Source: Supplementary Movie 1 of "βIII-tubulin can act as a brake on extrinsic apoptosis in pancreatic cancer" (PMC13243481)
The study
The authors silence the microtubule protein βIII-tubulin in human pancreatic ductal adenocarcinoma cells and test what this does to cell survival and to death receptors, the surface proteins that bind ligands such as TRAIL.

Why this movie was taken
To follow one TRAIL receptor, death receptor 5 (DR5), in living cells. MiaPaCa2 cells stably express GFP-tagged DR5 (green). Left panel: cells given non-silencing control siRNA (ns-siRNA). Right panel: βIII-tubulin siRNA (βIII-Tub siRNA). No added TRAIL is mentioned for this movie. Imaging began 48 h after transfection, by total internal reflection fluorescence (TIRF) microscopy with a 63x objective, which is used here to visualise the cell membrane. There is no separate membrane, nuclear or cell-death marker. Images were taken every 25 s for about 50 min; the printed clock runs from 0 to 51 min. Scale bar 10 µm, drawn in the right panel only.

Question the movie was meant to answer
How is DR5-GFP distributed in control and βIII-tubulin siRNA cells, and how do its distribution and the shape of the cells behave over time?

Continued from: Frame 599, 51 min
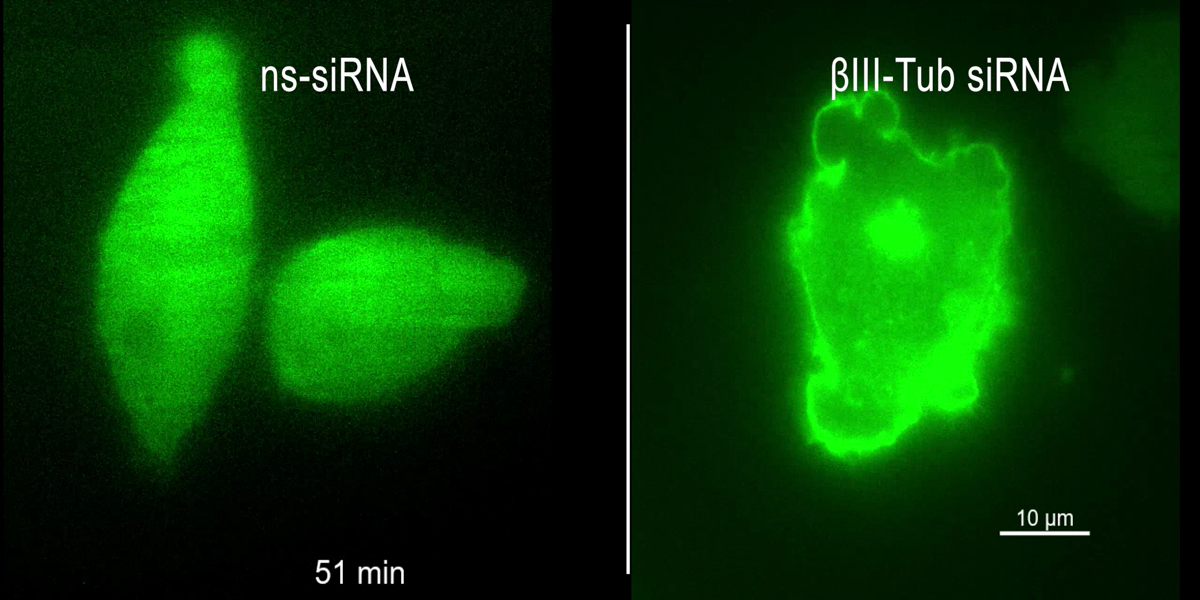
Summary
DR5 is a death receptor that binds tubulin, and in other cancer cells disrupting microtubules or silencing α-tubulin raised it at the surface (PMC6298406), so βIII-tubulin loss could alter both DR5 and the cell's mechanics. From 0 min the silenced cell carries DR5-GFP along a folded edge and in puncta, whereas the control cells show it diffusely. By 6 min the silenced cell's lobes prove to be blebs; small ones last about a minute, larger ones several. Blebbing is strongest at one end at 13 min, with a first flank bleb from 7 min, then moves around the edge until 51 min. Blebs repeatedly collapse into dense DR5 patches that thin to a rim, most clearly at 47 to 50 min, probably as actomyosin retracts and crumples membrane that then flattens. Internal puncta gather by 22 min into a DR5-rich mass that persists, probably endosomes or Golgi membranes; a round body beside it apparently takes in a punctum at 37 min and is lost by 44 min. The once dark centre brightens until it nearly matches the lobes. The cell does not fragment. The control cells do not bleb persistently; they remodel their tips, and from about 20 min a dim gap slowly opens along their contact.

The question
The movie answers this partly. In the control cells DR5 stays diffuse, apart from faint spots near 13 min and later faint parallel streaks that may be illumination, with smooth outlines and slow tip remodelling. In the silenced cell DR5 marks the edge, blebs, dense patches and an internal mass, and the shape changes continually; 0, 13, 29, 40 and 51 min show this contrast. The centre brightens about 3.5-fold from 24 to 51 min, while a dim neighbour in the same field rises about 1.5-fold and the controls barely change. Before 24 min the neighbour rose as much as the centre, so the early part is probably imaging. The movie does not show whether silencing raises total or surface DR5: there is no membrane marker, folds brighten the edge, the brightest patches are saturated, and focus and display scaling may differ. Nor does it show receptor activation or death. The two conditions already differ at 0 min, so cause remains open, and so does typicality: the dim neighbour shows neither rim nor blebs. In the paper's other movie, which lasts under a minute, some silenced cells again hold DR5 puncta and the brightest controls are diffuse, but the silenced cells are spread, without large blebs.

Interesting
First, the silenced cell blebs for 51 min without fragmenting. This could be sustained contractility or early apoptosis. GEF-H1 and RhoA are candidates, but βIII-tubulin silencing left the microtubule network of MiaPaCa2 cells structurally intact while raising caspase 3/7 activity (PMC4385848), and caspase-cleaved ROCK1 also drives blebbing (PMC11139034). Some blebs here last several minutes; in stem cells, apoptotic blebs retracted more slowly than those of living cells, about 64 s against 22 s (PMC6414319). I am confident of the blebbing but unsure of its cause. Inhibiting ROCK or caspases, with a live caspase reporter and longer imaging, would separate these.

Second, its internal DR5 mass forms by 22 min and outlasts most edge patches. It could be stalled Golgi export, clustered endosomes or a deep membrane fold; the apparent inward movement and fusion at 36 to 37 min favours endosomes a little. I am fairly confident that it persists, but not of its identity. Golgi and endosome markers, with photobleaching or surface-label uptake, would test this.

Third, the control cells' DR5-GFP lacks a rim and leaves a dim, rounded area, in one cell from about 8 min to the end and in the other intermittently, more like an intracellular pool than receptor on the basal membrane. Deep illumination or freed GFP could explain this; I hold it with low to moderate confidence. Surface DR5 antibody on unpermeabilised cells, a membrane dye and a GFP blot would test it.

